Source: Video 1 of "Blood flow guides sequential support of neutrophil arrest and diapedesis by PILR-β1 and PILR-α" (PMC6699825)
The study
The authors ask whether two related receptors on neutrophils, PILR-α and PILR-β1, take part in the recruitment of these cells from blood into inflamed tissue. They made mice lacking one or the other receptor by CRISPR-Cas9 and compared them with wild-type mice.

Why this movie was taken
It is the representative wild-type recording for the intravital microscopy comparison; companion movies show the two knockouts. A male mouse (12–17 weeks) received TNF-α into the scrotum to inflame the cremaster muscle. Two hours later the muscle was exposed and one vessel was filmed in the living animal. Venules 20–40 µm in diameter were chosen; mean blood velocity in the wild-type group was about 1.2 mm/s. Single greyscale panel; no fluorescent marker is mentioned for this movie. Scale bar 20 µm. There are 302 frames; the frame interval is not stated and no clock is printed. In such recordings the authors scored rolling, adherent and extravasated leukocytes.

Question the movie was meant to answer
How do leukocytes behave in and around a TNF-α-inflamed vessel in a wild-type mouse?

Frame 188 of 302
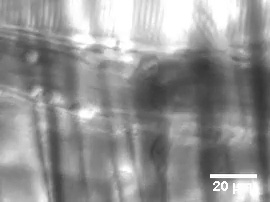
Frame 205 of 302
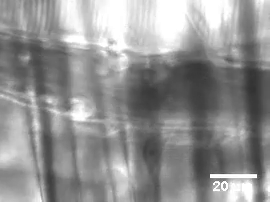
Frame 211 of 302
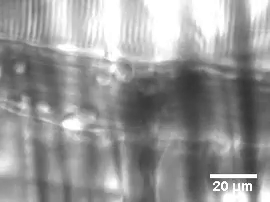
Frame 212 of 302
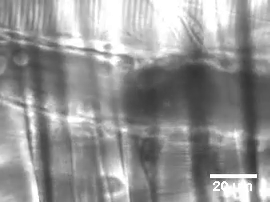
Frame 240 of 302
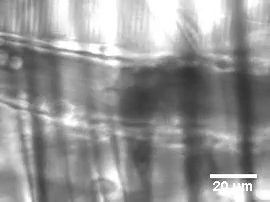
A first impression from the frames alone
The dome cell may round up and leave at about 205-214, instead of being climbed over by a roller. Seen: from 74 to about 173 a low, dark-capped dome, tapered at its edges, sits on the bright strip. At 188-190 only a smaller dark body remains beside the strip, at 205-211 a tall rounded body stands there, and at 224, with the wall fairly sharp, I see the strip without a clear dome. At 241 an oval lies just upstream of the strip, again with no obvious dome on it. The notes read 198-211 as a roller crossing a persisting dome, and place the dome's loss at 258-271. Inference: the same frames fit a flattened, bound leukocyte that retracts, rounds up and resumes rolling, which would be the cell seen downstream from 214. That would be visible reversal of firm adhesion, and would remove the main evidence that bound cells fail to capture rollers. Focus changes and a second cell arriving just upstream by 194-198 keep the crossing reading alive.

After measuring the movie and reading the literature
Stuck white cell probably stays while another passes
In the one case filmed, a cell-like body stayed at a stuck white blood cell's place on the vessel wall after a second, rolling cell had paused there and moved on, so the movie does not show the stuck cell simply letting go, although a swap of the two cells cannot be excluded.

The question is whether a neutrophil bound and flattened on the venule wall lets go, rounds up and rolls away at about frames 205-214, or whether a second cell passes it. There is one dome and one passage, and the decisive test, following identity through 201-208, cannot be run in this unlabelled single-plane movie.

After registration the dome is plain at 80-191. Its apparent shrinkage at 188-190 is mostly focus; 187, 189 and 191 show it in place. A second cell approaches from about 181 and rests against the dome; in 192, 194, 196 and 198 the two are separate. At 201-208 they cannot be separated. At 211 and 213 the low dark face is visible together with a separate cell just downstream, and at 224 and 226 it is still there with that cell far downstream.

I added a test for this face, with a threshold from dome-free frames. It passes 108 of 108 frames at 80-187, 6 of 10 at 201-210, 16 of 17 at 211-227, 2 of 16 at 256-271 and 0 of 31 at 272-302. Two control patches pass 2 and 0 of 17 at 211-227. It also passes 22 of 30 frames at 44-73, when other cells are at the site. It therefore shows that a body of this form remains, not which cell it is.

Some measurements went the other way. A fixed-box index moved to dome-free values at about 197-200 and a whole-patch classifier scored later frames as mostly dome-free. Both follow focus; the classifier did nearly as well on a patch outside the vessel. A focus-matched comparison was undecided. Trajectories fit either passage or exchange.

So two bodies go in, one remains and one leaves. Simple retraction with nothing left is unlikely. Passage over or beside the dome is the best reading, about 75%; exchange about 17%. Persistence of the original cell is inference, and nothing here tests adhesion state or mechanism.

In Video 2 one round, near-stationary cell does move off after others arrive; no dome-to-round release was found in the two companion movies, which were surveyed and not fully tracked.

The paper's intravital figures give group means only. Detachment of adherent neutrophils in venules is known under drug treatment (PMC3818079) and adhesion fails to be sustained without Syk (PMC2217554). Nothing new is demonstrated here. Confocal recording with sparse labelling would settle identity.

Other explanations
1. Exchange: the newcomer lodges and the original dome leaves. About 17%. FOR: overlap at 201-208; the template identifies a body at the site and not which cell; the trajectory fits either. AGAINST: the newcomer would need the same place, face and slope by 211-213.
2. The dome rounds up and leaves with nothing left (the first reader's reading). About 4%. FOR: index and classifier shift, both focus-confounded. AGAINST: 16/17 frames at 211-227 keep the face, and the separate newcomer at 192-198 is unaccounted for.
3. Bright strip plus focus mimics a persisting dome. About 4%. FOR: the strip is bright without a dome (68, 284-290). AGAINST: dome-free frames 272-302 pass 0/31 and 1-43 pass 4/43.

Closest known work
Nearest opened: PMC3818079, chemerin15 makes about 50% of adherent neutrophils detach from TNF-inflamed mesenteric venules, on average 3.4 min after injection. Same: loss of firm adhesion in living venules. Differs: drug-induced, counted cells, no single-cell rounding.
PMC2217554 (opened): without Syk, early adhesion is normal but adhesion and rolling return to baseline at 5 min or more, with a spreading defect. Same: adhesion is reversible and linked to spreading. Differs: knockout cells, population counts.
PMC8230032 (opened, passages only): review whose references include Kunkel 1998 (primary and secondary capture in vivo) and Walcheck 1996 (neutrophil-neutrophil interactions under flow); those originals were not opened.
PMC10431918: seen as a search result only.
Left as new: nothing demonstrated.

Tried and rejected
Whole-patch classifier: scores dome-free after 200 but fails its outside-vessel control. Fixed-box dark-face index: shifts to dome-free values at about 197-200, alternates with focus, affected by the next roller from about 228. Focus-matched score: undecided after 200. Notch between stacked bodies: also present in dome-free frames 56, 58 and 288. Trajectory extrapolation: not decisive. No neighbouring frames identical in Video 1 (smallest mean difference 5.1).

